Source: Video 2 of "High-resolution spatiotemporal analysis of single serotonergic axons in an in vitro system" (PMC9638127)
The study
The authors grow primary midbrain neurons from newborn C57BL/6 mice (postnatal days 1-2), dissected at the level of the rostral raphe nuclei, and examine single axons with confocal microscopy of fixed cells, label-free live imaging and super-resolution microscopy.

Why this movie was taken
To watch living axons alongside the fixed, stained preparations. It shows one growth-cone region in an untreated neuronal monolayer (no glial layer) after 1 day in vitro, at 37°C and 5% CO2. Imaging is 3D holotomography (60x objective, 520 nm laser), with contrast from refractive index. There is no fluorescent marker, so the axon's type is not identified and it may not be serotonergic. Single greyscale panel, apparently a z-projection; stacks of about 95 sections were taken about every 7 s. No clock or scale bar is visible in the frames examined; total duration is not stated.

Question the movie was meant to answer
How do a growth cone and the axon near it behave over time, in shape, position and relation to their surroundings?

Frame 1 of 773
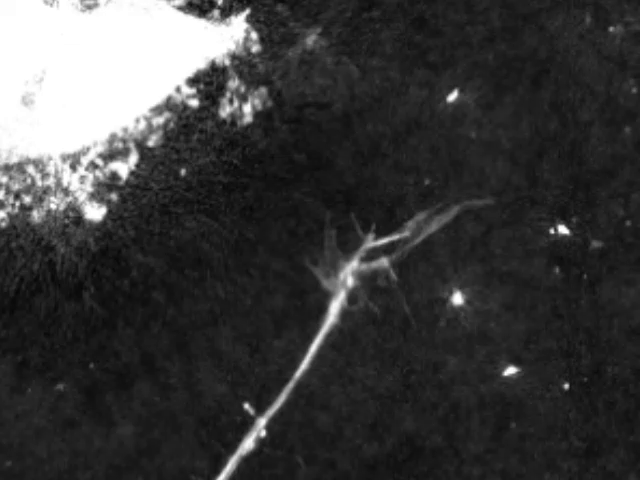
A young neuron is exploring its substrate through a growth cone, the motile tip of its neurite (probably an axon, of unidentified transmitter type). Contrast here comes from refractive index, which mostly tracks how densely protein and organelles are packed, so the compact shaft stands out while the thin peripheral domain is faint. In growth cones generally, actin polymerises at the leading edge and flows rearward under myosin pull. Where adhesions grip the substrate, this flow is coupled to traction, protrusion advances, and microtubules and organelles follow to consolidate new shaft. The movie asks how this cycle plays out over time in one living tip without a glial layer.

At the start the cone is spread and polarised. Two dense arms fork from the shaft's end and feed thin, veil-like extensions that converge into one long leading process, while fine filopodia fan out on both flanks, some pointing back or sideways. The denser arms probably hold microtubules and organelles, the faint sheets mainly actin. Small side protrusions on the shaft farther back could be collateral filopodia or varicosities. A large, thick cell body or cluster lies nearby, without visible contact. A single frame cannot show whether the cone is advancing, pausing or choosing a branch.

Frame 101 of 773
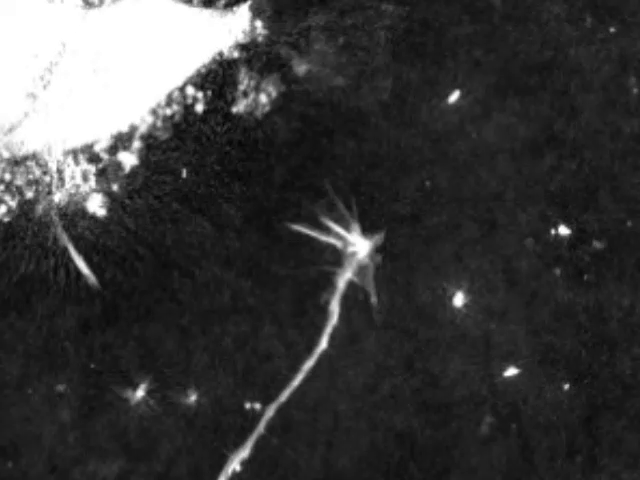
The growth cone is re-choosing its direction rather than extending steadily. Its long leading process splits into two, thins while a star of filopodia surrounds the hub, and is then rebuilt at a steeper angle beside a veil on the flank nearer the large cell mass. That process is lost too, and by the end the densest spikes point toward the mass. The neck has moved forward only slightly, so protrusion is mostly being cancelled by retraction.

The process goes as the cone draws into a compact, folded palm. This probably reflects actin flow and myosin contraction outpacing adhesion, with actin bundles then regrowing on the new side. Attraction to the neighbour is possible, but a random switch is equally so.

The shaft becomes thinner and kinked, suggesting altered tension or local release from the substrate. Because it separates from the small side knob, that knob may be attached debris or a membrane remnant rather than a collateral. The mass also puts out a spike and a shifting faint veil, without visible contact.

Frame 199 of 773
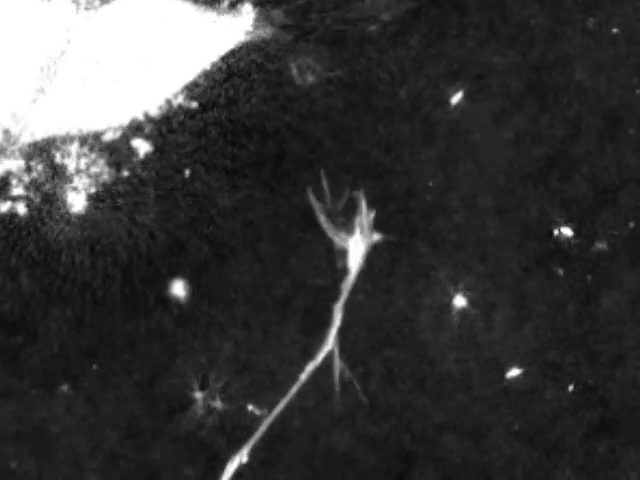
The growth cone is still sampling directions without advancing: its neck ends almost where it began, while its protrusions turn over repeatedly. The spikes aimed at the large cell mass fold back along that flank and give way to a broad veil. The cone then draws this into a tight forward bundle, sends a spray of filopodia out on the opposite flank, and ends with two curved forward arms. This weakens the case for steady attraction to the mass; a search with no lasting adhesion on any side fits better. The dense swelling now at the neck probably reflects organelles and cytoplasm gathering behind a stalled front.

The spray does not stay with the cone. It folds rearward and its base slides step by step down the shaft to the bend, where it ends as a forked pair. Filopodia made at the cone are therefore being carried back along the axon, perhaps with rearward-moving actin, so the pair is not a new branch sprouting at the bend. An earlier fine filopodium at the bend had come and gone.

The mass loses its spike, and from its corner extends then largely withdraws a thin, broad-tipped process, without visibly touching the cone.

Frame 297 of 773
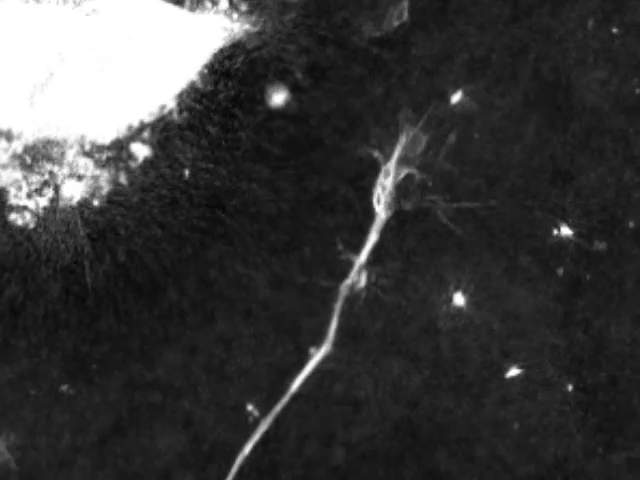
The growth cone now makes net progress: its neck and tip end clearly farther forward, and the axon behind has lengthened. It first opens into a wide fan. One very long filopodium then meets, at least in projection, a thin process reaching out from the large cell mass, the first apparent contact between them. The link is complete only briefly and then fades to a trace, and the cone neither follows it nor collapses. Instead it narrows, elongates and advances alongside the mass, tilting slightly away from it, so the contact was probably too weak or brief to steer it.

Fine filopodia left on the shaft near the cone's former position suggest consolidation: the old cone base becomes axon while some peripheral actin lingers. The forked pair at the bend shrinks to one filopodium and vanishes, so it was not a new branch. At the end the cone's core opens into dense loops, perhaps splayed or looped microtubule bundles, or folded membrane around thin gaps; refractive index cannot distinguish these. Long filopodia still probe the side away from the mass.

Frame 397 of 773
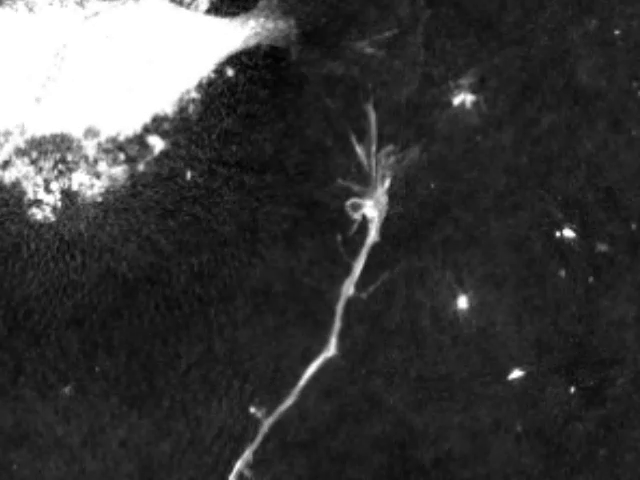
The growth cone has stalled again: its neck ends level with or slightly behind its earlier position, so the previous advance has not continued. Its loops close into a dense hub, and nearly all its filopodia swing toward the large cell mass as a fan. These give way to spikes on both flanks, then to one long process aimed near the mass's corner. That process also disappears, without visibly reaching the mass or drawing the cone after it. This again suggests actin-driven probing without adhesion strong enough to let microtubules consolidate a direction.

While the long process is out, a veil folds rearward on the opposite flank. It becomes a spray of filopodia whose base slides back along the shaft and dwindles there to a fine thread, repeating the earlier rearward sweep. Much of the later fringe on the new axon therefore comes from the cone rather than sprouting in place.

The cone ends with forward filopodia and a small ring at its neck. In other neurons, paused and enlarged cones can contain looped microtubules [PMC4529215], but a curled filopodium or membrane vacuole could look the same. The mass extends and loses a looped process, then broadens at its corner.

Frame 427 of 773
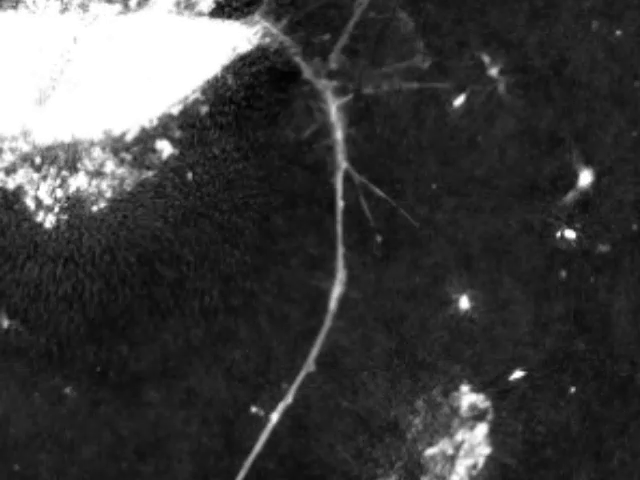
The growth cone breaks out of its stall and links up with the large cell mass. The small ring at the neck gives way to a curved process on the same side, so a curled process now seems likelier than a vacuole. The cone then fans forward and its neck advances rapidly. A faint strand joins it to the mass's corner, then thickens until it is nearly continuous with the shaft. Unlike the earlier brief link, this one lasts to the end of the interval, at least in projection; which cell supplied the strand is unclear.

As the strand forms, the upper shaft already swings toward the mass and its kinks smooth into a taut arc, suggesting that it is under tension. A small speck stays on the substrate where a bump on the neck had been, marking where the axon peeled away. Probably adhesion at the contact couples actin flow to traction, and denser cytoplasm, perhaps with microtubules, follows. The cone is not wholly committed, since it also sends out a forward arm and long lateral filopodia. Two rear-facing filopodia remain on the shaft where the cone recently spread, again suggesting consolidation. A granular body, perhaps another cell or a fragment, also appears nearby, without touching the axon.

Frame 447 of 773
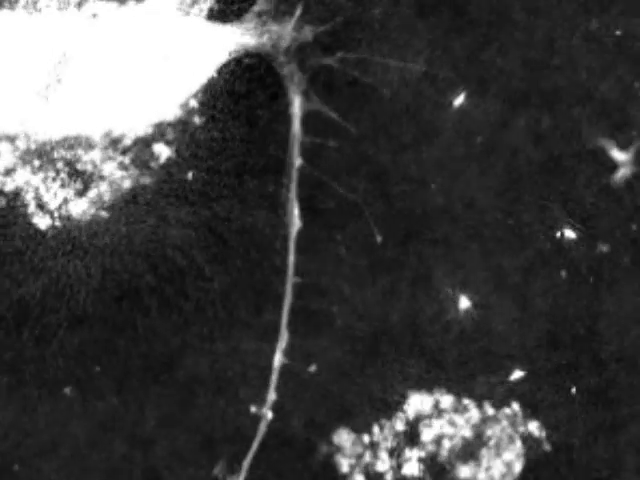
The contact now bears load: the axon is hauled toward the large cell mass and straightens between the mass's corner and a point farther back near the side knob, where the shaft barely moves. This sideways swing takes up slack more than it adds length. The joining strand shortens and widens into a cone spread against the corner. Because the corner hardly shifts, the pull probably comes mainly from actomyosin in the cone and tension in the axon, with the mass as anchor.

The shaft appears to peel off weak attachments. One rear-facing filopodium becomes joined by a thin thread to the speck already left on the substrate; the far end then stays fixed while the base moves away, stretching it like a retraction fibre. A second speck is left lower down, exactly where the shaft had a small bump, and is soon tied to the shaft by a faint thread of its own. Filopodia facing the mass lengthen, appear to join and then vanish, while the forward arm is lost and lateral probing continues.

The granular body becomes a larger, lobed aggregate, possibly a blebbing or dying cell, without touching the axon.

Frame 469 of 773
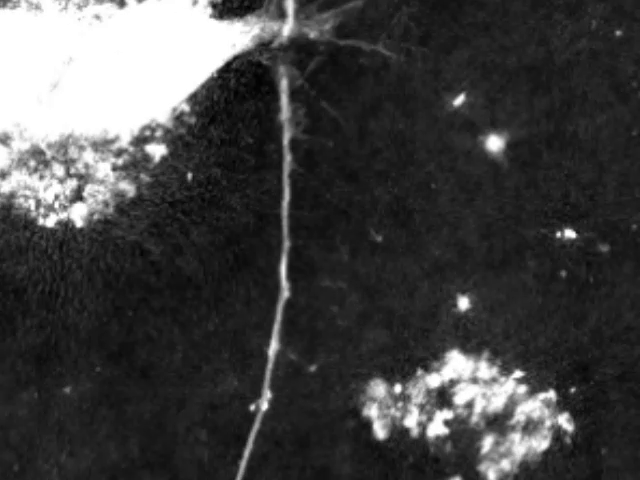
The axon stays anchored at the mass's corner and settles into a straighter, tauter line, swinging only a little farther toward the mass. Most of the pull therefore seems to have been spent earlier. The cone spreads compactly over the contact, while its outer filopodia keep turning over.

By the end, a dense strand crosses the corner in line with the shaft and runs out of view. It could be the axon extending past the contact as microtubules and cytoplasm fill it, but its abrupt appearance also fits another neurite swinging in. The faint stretch between strand and shaft, close to the very dense mass, leaves continuity unproven.

The stretched rear filopodium stays pinned to its substrate speck as its base shifts, then its thread fades until little but the speck remains visible. This supports a retraction fibre that thinned or broke. A slight bend in the shaft, near another small filopodium, suggests a remaining attachment.

The lobed aggregate shifts and changes shape without touching the axon, perhaps drifting passively.

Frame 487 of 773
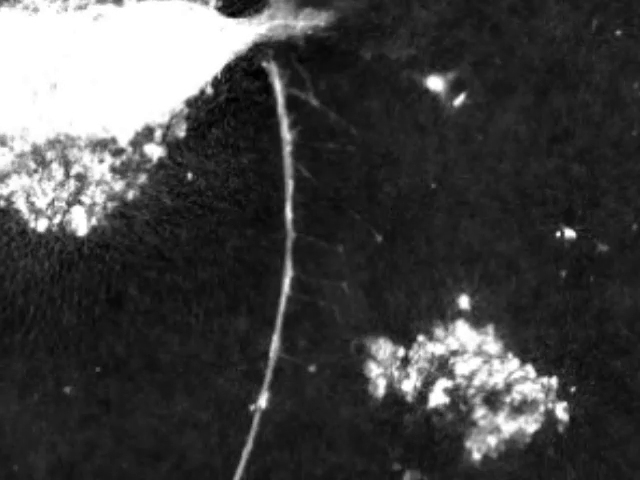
The axon stays at the mass's corner, but its front is being reorganised. The dense strand that crossed the corner soon vanishes, so it was not a stably consolidated extension; it may have withdrawn, folded, or belonged to another neurite. The corner veil gathers into a tapered process with a dense line inside, pointing away from the mass. That line could be the axon turning along the corner or the mass's own process, because the stretch between it and the shaft's end is still unresolved.

The shaft's end hooks farther toward the mass while its middle holds or bows slightly away, so the straight line becomes a smooth arc. Tension may have eased, or side attachments may be resisting the pull. Fine threads now line the convex side, some ending at specks: probably retraction fibres, with new filopodia possibly among them. A faint thread again reaches the old remnant, so that fibre may have thinned rather than broken.

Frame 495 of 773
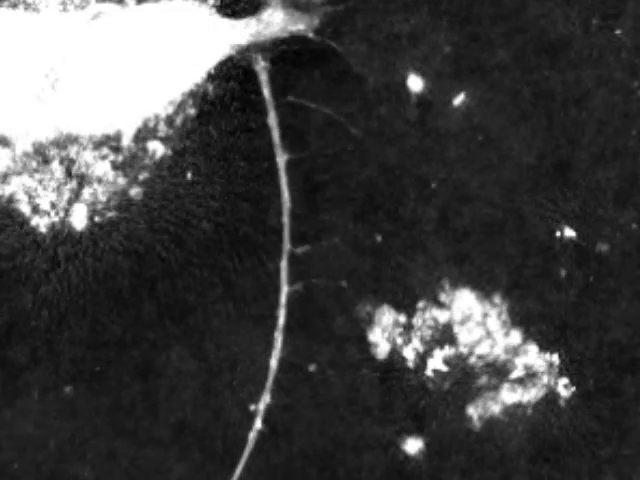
The axon is still being drawn toward the large cell mass. The end of its shaft shifts closer to the corner and widens slightly, and the upper shaft follows, while the shaft near the side knob hardly moves. Tension is therefore probably still being applied at the contact, which makes the earlier suggestion that it had eased less likely.

The threads on the convex side are thinning out. Several fade, leaving stationary specks, and the one nearest the contact keeps its far end in place while its near end no longer visibly reaches the shaft. This fits retraction fibres thinning or giving way as the axon peels off the substrate. Two mid-shaft threads persist and gain denser bases, either membrane tented outward by the pull or actin regrowing along the old fibres.

The tapered process at the corner shortens and blunts, then shows a fine curved filament at its tip, so it too is not a settled extension; its owner remains unclear. The lobed aggregate drifts over a particle fixed to the substrate, without touching the axon.

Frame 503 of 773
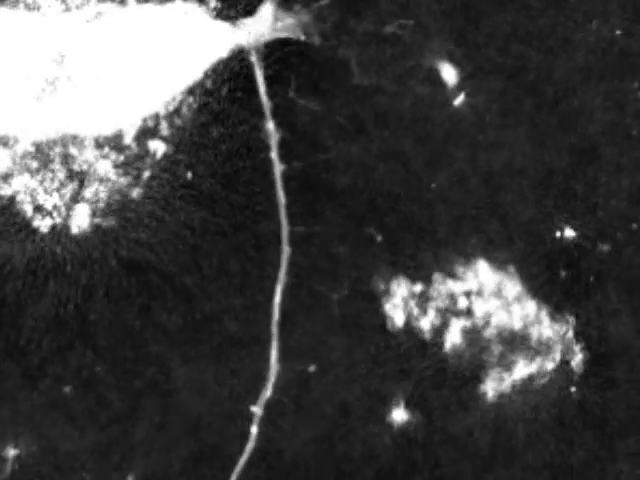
The pull at the contact continues even though the axon's side attachments have become hard to see. The upper shaft swings a little farther toward the large cell mass and straightens, and its end now runs almost directly into the corner, narrowing the unresolved gap, though the overlap still hides which cell owns the structures beyond.

The two mid-shaft threads lose their denser bases and fade to faint fragments, with small nubs where they met the shaft. This favours membrane tented outward by tension that has now slackened, but fading does not prove that the threads have broken, and actin regrowth along them remains possible. The thread nearest the contact also fades, with short, curled pieces showing near it, as might be expected of a retraction fibre losing its load.

The smooth arc gives way to straighter segments with bends at mid-shaft and just above the side knob, probably where adhesion remains. The lowest stretch of shaft scarcely moves and stays alongside the stationary knob, consistent with the knob being fixed to the substrate.

At the corner, the curved filament disappears and the blunt process opens into a fan-like veil, so the contact zone is still remodelling.

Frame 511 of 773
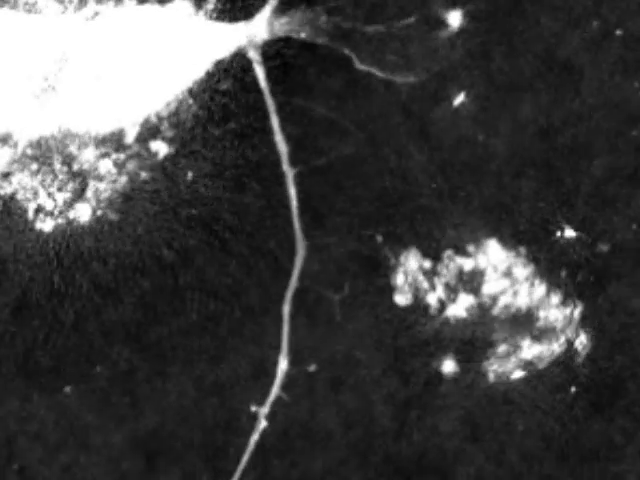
The axon's middle now moves back away from the large cell mass while its end stays at the corner, so the contact no longer dominates the balance of forces. At mid-shaft, a thread runs from the bend to a fixed speck, and the shaft shifts that way in two steps, the second larger. The two nearly straight segments meeting at this bend suggest a sideways pull, probably through surviving adhesion and actin. Slack from lower tension at the contact is also possible. The mid-shaft threads that had faded are visible again, so they had probably become too thin to detect rather than snapped, though actin regrowing along old tracks would look similar.

The lower shaft swings slightly clear of the stationary side knob but stays joined by a short stalk, and small spikes appear nearby.

At the corner, the veil sends out a long, curved process and a fainter second one, both near faint earlier traces. They may be following old fibres or residue; their owner remains uncertain.

The lobed aggregate shifts and its cleft opens, without touching the axon.

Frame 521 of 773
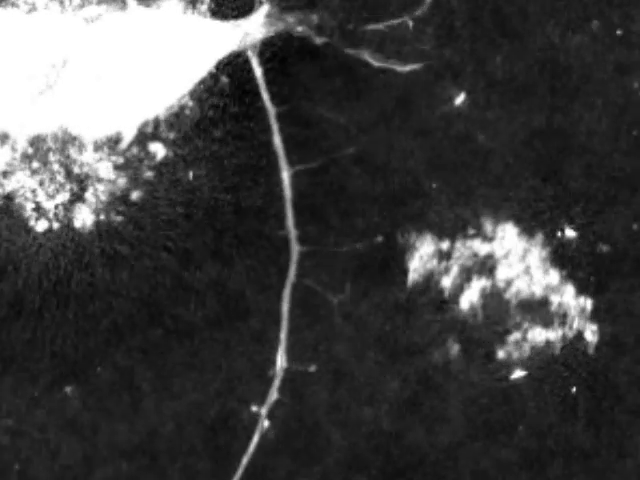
The tug-of-war is finely balanced. The axon's middle first bows very slightly farther outward, then steps back toward the large cell mass, recovering less than half of its earlier sideways move, while its ends shift little. The contact has therefore not lost its hold. Renewed tension there probably flattens the mid-shaft bend, though a weaker opposing pull would do the same.

As the shaft withdraws, several threads on its convex side become distinct and span to the same forked remnant and specks as before. This favours retraction fibres stretched between axon and substrate, although actin regrowing along old tracks remains possible.

At the corner, the longer curved process thickens and straightens as its link to the veil fades, and the second gains an upturned end. Its owner is still unclear. The lobed aggregate shifts farther from the axon and uncovers a particle that has sat on the substrate throughout, which fits passive drift over the surface.

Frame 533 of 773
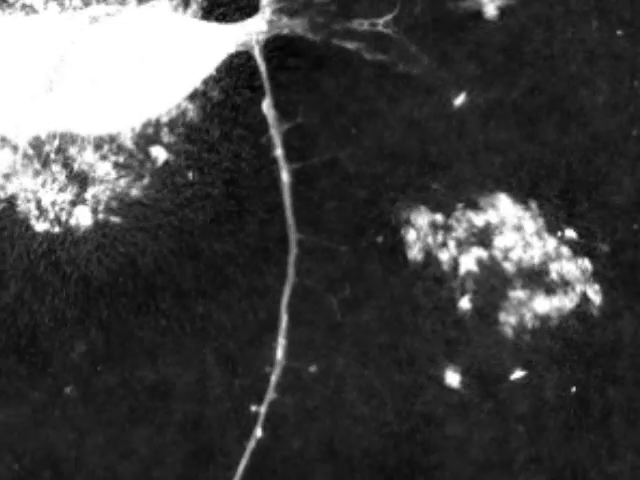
The axon sways rather than settling. Its shaft first bows back outward, undoing the last massward step, then returns toward the large cell mass in two further steps and ends only slightly nearer to it than before, while the contact holds. Reversals this quick fit a shaft hung between an anchor at the contact and compliant side attachments, with small changes in pull on either side shifting the balance. Its lower bend also softens, so the movement now reaches nearer the side knob, which stays fixed. The mid-shaft threads fade again as the shaft returns, and the lowest one leaves its end speck stationary. Fading alone does not prove breakage, because earlier threads reappeared.

Near the contact the shaft narrows and a small swelling appears just behind it, beside a short, forked filopodium. This could be an organelle or cytoplasm collecting, or a bead formed as tension changes; its movement is not established.

At the corner, the longer process rejoins the veil, then frays and loses density, while the second gains a branched, partly looped end linked to the veil. Remodelling thus shifts between processes of uncertain ownership. The aggregate changes shape and shifts without touching the axon.

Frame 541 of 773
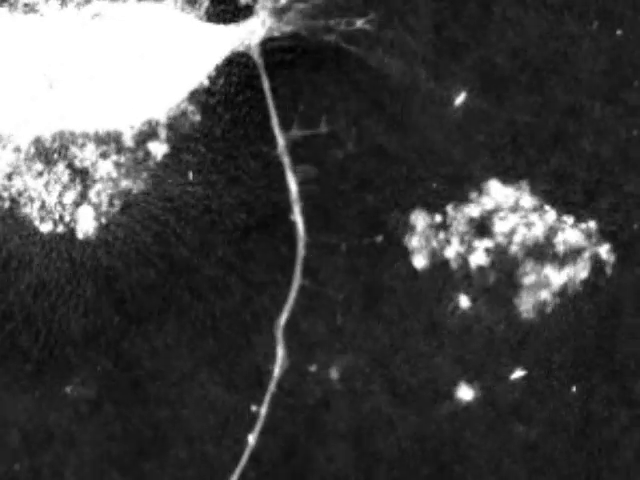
The pull toward the large cell mass gives way again. The axon's end stays at the corner, but its middle swings outward late in the interval, so the preceding massward return was reversible. The bulge peaks where a faint, beaded thread runs to a stationary speck, which fits traction through a surviving side attachment. A sharper, S-shaped bend forms lower down, starting before the middle moves; this also fits slack buckling as tension at the contact falls, and both may contribute.

Near the contact, the swelling is gone, so it was not a lasting varicosity. The forked filopodium beside it is replaced by a longer one with two upright side spikes, probably from local actin assembly. Farther back, a bead moves away from the contact, roughly along the shaft. Cargo transport or sliding of the shaft itself could explain this.

At the corner, the longer process fades and the other loses its upturned tip, so neither is consolidating. The aggregate shifts farther away and uncovers another particle that was on the substrate before it arrived, without touching the axon.

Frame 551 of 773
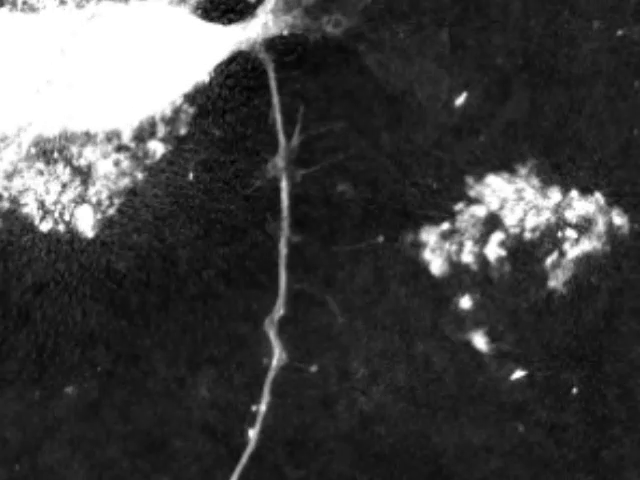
The axon's middle swings back toward the large cell mass in two similar steps, and the outward bulge becomes a nearly straight segment. The side attachment seems to have yielded: its thread spans to the shaft at first, but by the end it still meets the stationary speck and no longer visibly reaches the shaft, which keeps a small nub opposite. Yet the lower S-bend sharpens, with a thread now running from its outward corner to a fixed speck. Local anchorage there therefore explains this bend better than the general slack suggested earlier.

Near the contact, the spiked filopodium gives way to several filopodia on both sides of the shaft, around a small, veil-like swelling. This probably reflects a local burst of actin assembly and could precede a collateral branch, but earlier tufts were transient.

The shaft's end thins and shifts slightly outward, and its junction with the corner is harder to trace, so the contact may be weakening. The corner's forked process is lost, leaving a small ring of uncertain ownership. The aggregate drifts farther away.

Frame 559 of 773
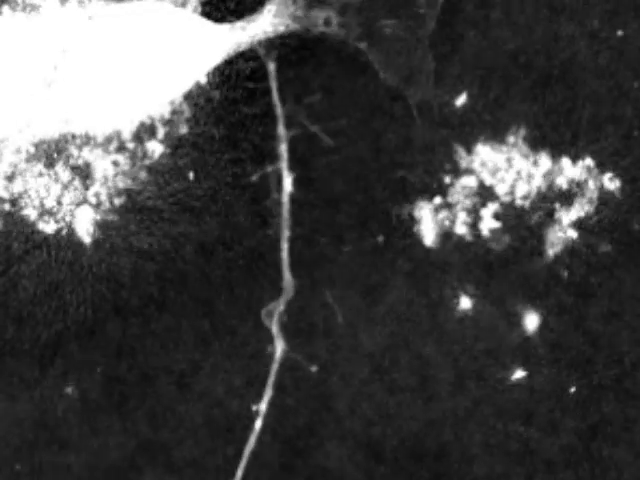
The corner of the large cell mass now spreads a broad, thin sheet away from the axon, the main gain of this interval. Its edge is only a trace at first, then late on it becomes a concave arc ending in a fine filament. Such arcs usually form where actomyosin tension pulls membrane taut between adhesions; whether the mass or the axon's own cone supplies it remains unclear. The shaft's end forks at the corner, so the contact holds, perhaps through two strands.

The filopodial tuft collapses early and its swelling flattens; the earlier hint of a collateral branch is not borne out. A dense bead appears lower down, possibly organelles gathering. The thread to the mid-shaft speck fades and the curved one below it shortens, while the thread at the S-bend persists.

Just above that anchor, the shaft shifts slightly outward while a thin strand stays on the inner side, enlarging a small gap into a loop. This could be a membrane fold or splayed microtubules. The aggregate drifts on, late and separately.

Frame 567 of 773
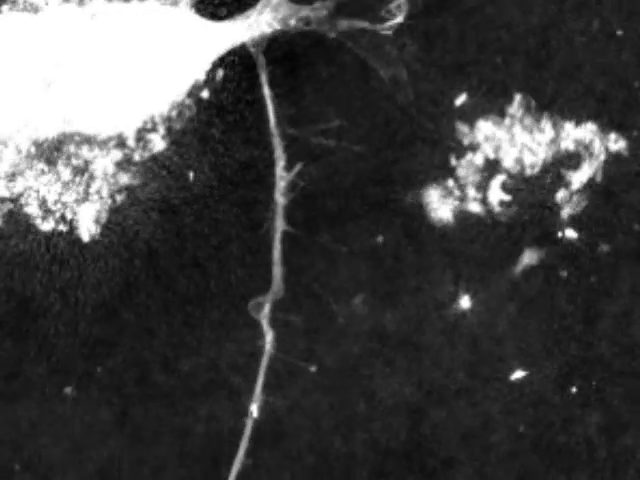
The pull toward the large cell mass regains the upper hand, and nearly the whole visible axon shifts that way, the upper part mainly in the first half of the interval and the lowest part more in the second. Its forked end closes into one strand at the corner, so the contact is holding. Lower down, the S-bend softens while its thread lengthens to the same fixed speck. The anchor persists but yields, as a stretched retraction fibre would. The loop travels with the shaft, which favours a membrane fold or splayed core over an attachment to the substrate. The lower shaft also moves onto the nearly stationary side knob.

At mid-shaft, filopodia on the side facing the mass disappear, while threads and short spikes appear on the trailing side. These probably combine stretched membrane with fresh actin protrusion.

At the corner, the broad sheet largely collapses late, as a dense process with a curled, looped tip forms beyond it. Contraction may have bundled the sheet, though a separate process remains possible and ownership is still unclear. The aggregate drifts on, and a free particle that had been following it passes close by.

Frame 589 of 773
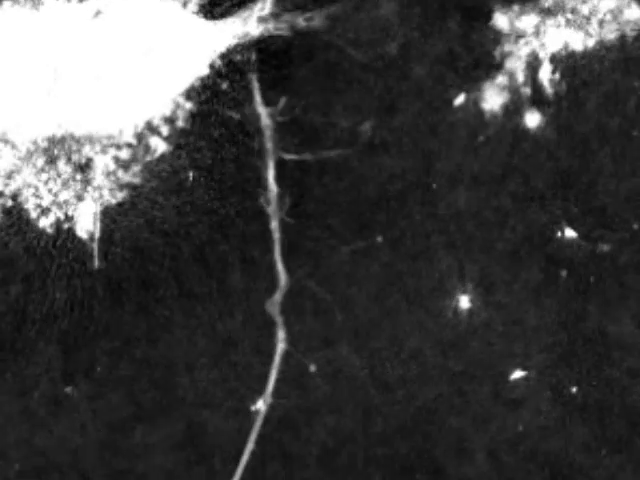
The axon is now pulled in opposite directions at its two ends. Its lower half drifts steadily back outward, undoing the last swing, and clears the fixed side knob, to which it stays joined. Its upper half leans slightly farther toward the large cell mass. The thread at the S-bend shortens toward the same stationary speck, as expected if that anchor is recoiling or pulling. The loop beside it narrows to a nub as the shaft passes outward, which fits a membrane fold being drawn in.

At the corner, the curled process goes early, leaving wispy strands and then an upright one. The axon's last stretch ends faint and thin: it may be stretched, weakening or hidden beside the dense mass, so detachment is not shown.

Brief, broad-tipped filopodia give way to a long one from the upper shaft, probably renewed actin assembly. The mass also extends a thin spike late.

The aggregate drifts away, and the free particle follows the same course, which suggests that both are carried by fluid flow rather than crawling.

